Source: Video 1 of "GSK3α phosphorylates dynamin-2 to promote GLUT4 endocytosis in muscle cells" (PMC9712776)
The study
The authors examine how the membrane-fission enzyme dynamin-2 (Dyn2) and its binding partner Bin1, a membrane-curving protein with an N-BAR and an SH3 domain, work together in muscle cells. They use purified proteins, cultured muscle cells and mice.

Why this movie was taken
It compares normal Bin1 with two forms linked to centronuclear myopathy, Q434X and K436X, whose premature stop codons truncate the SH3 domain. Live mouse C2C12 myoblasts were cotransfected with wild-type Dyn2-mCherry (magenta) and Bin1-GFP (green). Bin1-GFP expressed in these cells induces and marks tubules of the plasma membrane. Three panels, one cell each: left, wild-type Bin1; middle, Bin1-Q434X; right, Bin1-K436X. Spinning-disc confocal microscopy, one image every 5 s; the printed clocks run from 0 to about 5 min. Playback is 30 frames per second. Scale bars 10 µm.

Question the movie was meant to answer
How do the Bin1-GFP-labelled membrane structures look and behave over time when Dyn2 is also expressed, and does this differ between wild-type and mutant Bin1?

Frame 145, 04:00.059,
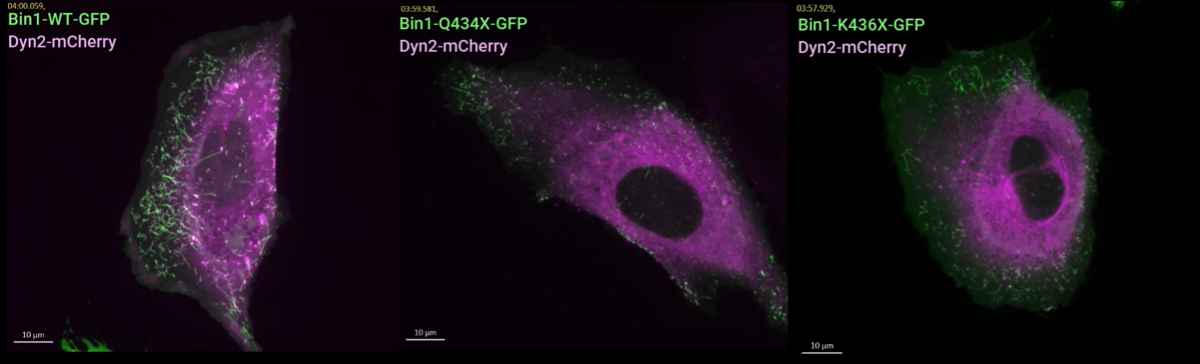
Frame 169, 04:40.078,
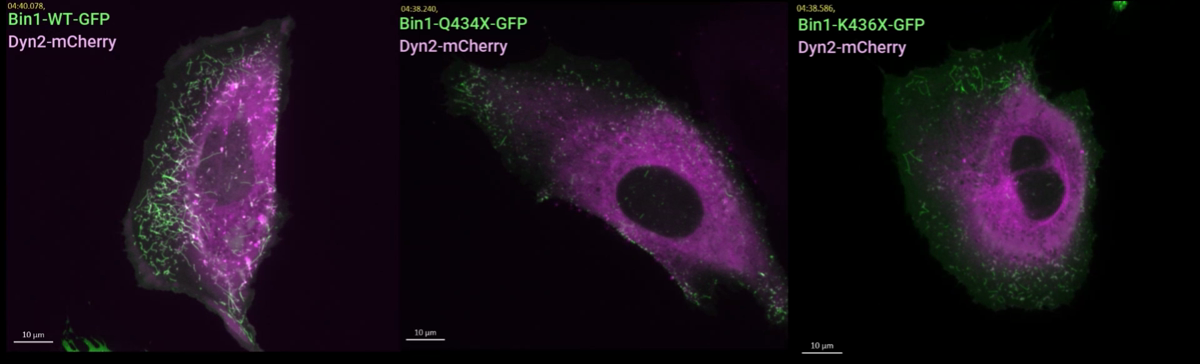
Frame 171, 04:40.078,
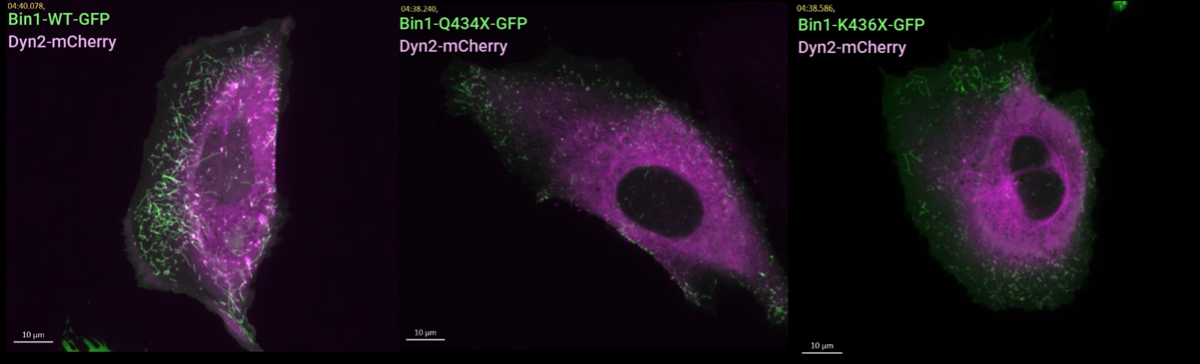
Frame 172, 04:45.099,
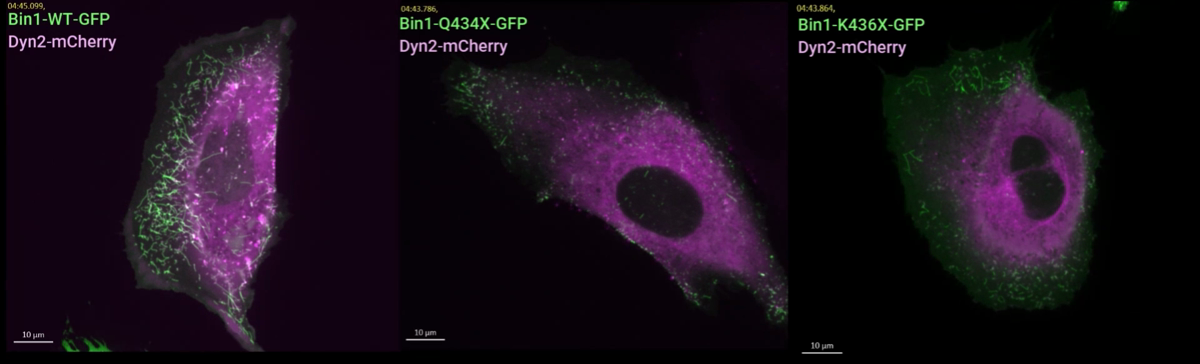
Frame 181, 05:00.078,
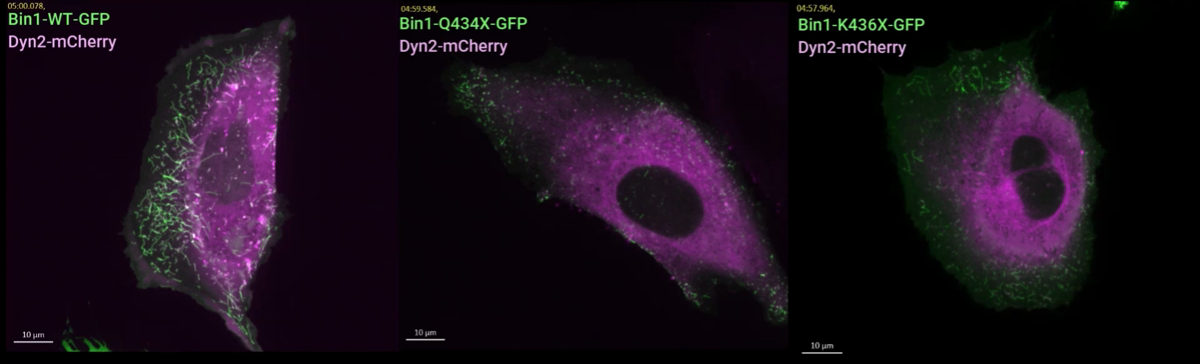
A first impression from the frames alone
A long-lived truncated-Bin1 tubule stretches, separates and recoils with no visible Dyn2. Frames: the fork keeps its shape for over 4 min. Its link lengthens from about 1.2 to 1.5 µm, vanishes between about 4:44 and 4:48, and one free arm curls and draws back about 0.3 µm. No Dyn2-mCherry spot is seen on it. Inference: stretch followed by recoil fits mechanical rupture of a thin Bin1 tube. If so, tubes lacking a full SH3 domain could be lost without strong Dyn2 recruitment. Undetected Dyn2, or two touching tubes unhooking, would look similar. It is a single event in one cell.

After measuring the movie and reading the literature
Bridge between two membrane tubes disappears once
In one cell, once, the faint bridge between two membrane tubes disappeared within a 5-second step and the bent tube opened out, with no dynamin-2 visible at the bridge's middle, but the images cannot tell a snapped tube from two touching tubes that unhooked.

One event, in one K436X cell, was measured. The tests that would identify its cause could not be run: faster imaging, a membrane marker, dynamin inhibition, and a sample of further events.

Bin1 bends muscle-cell membrane into tubules, and dynamin-2 can cut them. The first reader saw a truncated-Bin1 tubule stretch, part and recoil without dynamin, and suggested mechanical rupture.

The parting is real. The bridge between a lower tubule's tip and the kink of an upper tubule vanishes between frames 174 and 175. Its minimum falls from 0.65 to 0.15 of the neighbouring shaft's brightness while that shaft stays constant, so bleaching and focus are excluded. The kink then opens from 87° to 129° in 15 s. That suggests released tension.

Several measurements temper it. The stretch is only about one pixel and not steady. The upper arm was already drifting away; its brightest point moved 2.1 pixels in the last 15 s against an expected 1.3. One edge measure shows a jump, but the lost bridge can bias it, and the row just above shows none. The kink had also opened 18° earlier with the bridge intact.

Dynamin is not detectable at the bridge's midpoint: red averages 0.03 against 13-20 for bright puncta, and the same measure finds a real spot nearby. But the break lies nearer the kink, where weak red of 2.3-5.9 was present and lacked its own control. A weak, brief or unlabelled dynamin is possible.

The fork did not persist unchanged. The bridge was strong in the first ~25 s, weakest around frames 24-36, and strong again near 147-153. Whether it fully separated then is uncertain: some signal stayed above background. Nearby tubules also join and part. Two tubules touching and letting go explains this at least as well as one old tube breaking, although a stub left behind favours a real tube.

The source paper reports frequent fission in this genotype, credits dynamin-2, and illustrates another part of apparently the same cell. In its review history the authors say fission does not immediately follow dynamin recruitment. The nearest opened paper filmed unstable BIN1 tubules in the same cell type; what remains new is a single link loss. Scission of endophilin-coated tubes by pulling is known, but the stretch here, at most 9 nm/s, is slow for it.

Verdict: a genuine single separation, probably with tension release; dynamin-independent rupture is untested. Video 2 cannot test it.

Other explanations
(1) Ordinary dynamin fission with weak, brief or unlabelled dynamin, ~35%. For: the paper reports frequent fission in this genotype; weak red at the kink (2.3-5.9) is not excluded as Dyn2. Against: midpoint red is indistinguishable from zero in every 5-s snapshot; kink red does not rise before the break (2.7 at 171, 2.3 at 174).
(2) Unhooking of two touching tubules, ~45% (see best explanation).
(3) Dynamin-free rupture under tension, including friction-driven scission, ~10%. For: slight lengthening, then kink opening. Against: lengthening was at most ~9 nm/s (from the 147 minimum), below the extension speeds discussed in PMC5576516, and not monotonic; K436X keeps ~0.6 of wild-type Dyn2-PRD binding (Fig. 2C).
(4) Bin1 leaving an intact tube, ~7%. For: GFP marks Bin1, not membrane. Against: kink opening coincides.
(5) Focus, bleaching or compression artefact, ~3%. Against: constant shaft brightness; separation persists for three time points.

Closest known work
Nearest opened: PMC7949082. BIN1-GFP tubules in C2C12 cells grow and shrink (0.04 and 0.07 µm/s) with BIN1 alone and nearly stall with dynamin 2; K436X/Q434X give short, aggregated tubules. Same: unstable tubules when the Bin1-Dyn2 interaction is weak. Left as new: one K436X link seen to disappear with kink opening.
PMC9712776 (source, opened): fission of K436X tubules reported as a class and assigned to Dyn2; this event not described.
PMC5576516 (opened): endophilin-scaffolded tubes break when elongated without dynamin; other protein, controlled pulling.
PMC12778047 (not opened; abstract opening only): reviews friction-driven scission.
PMC3465558 (not opened; abstract opening only): amphiphysin and other BAR scaffolds limit fission.

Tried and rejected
Red outline of the tubules by eye: rejected as evidence of Dyn2, since green-only images put through 4:2:0 colour subsampling can give it; at the link midpoint simulated and measured red agree. Surrounding red noise has SD 3-4, so Dyn2 below about a quarter of a bright punctum is not excluded. Bleaching or focus: rejected. Whole-region red/green ratios: background-dominated, not used. Z-scores for the link: null boxes vary in structure; they favour residual link signal at frames 24-36 and are reported as evidence against full separation. Row-152 recoil of 0.68 µm with deceleration, from my first draft: withdrawn as the main measure because the link can bias it. Kink tracking before frame 70: unreliable, blob changes shape. First Video 2 script ran out of memory; rerun could not be scored.

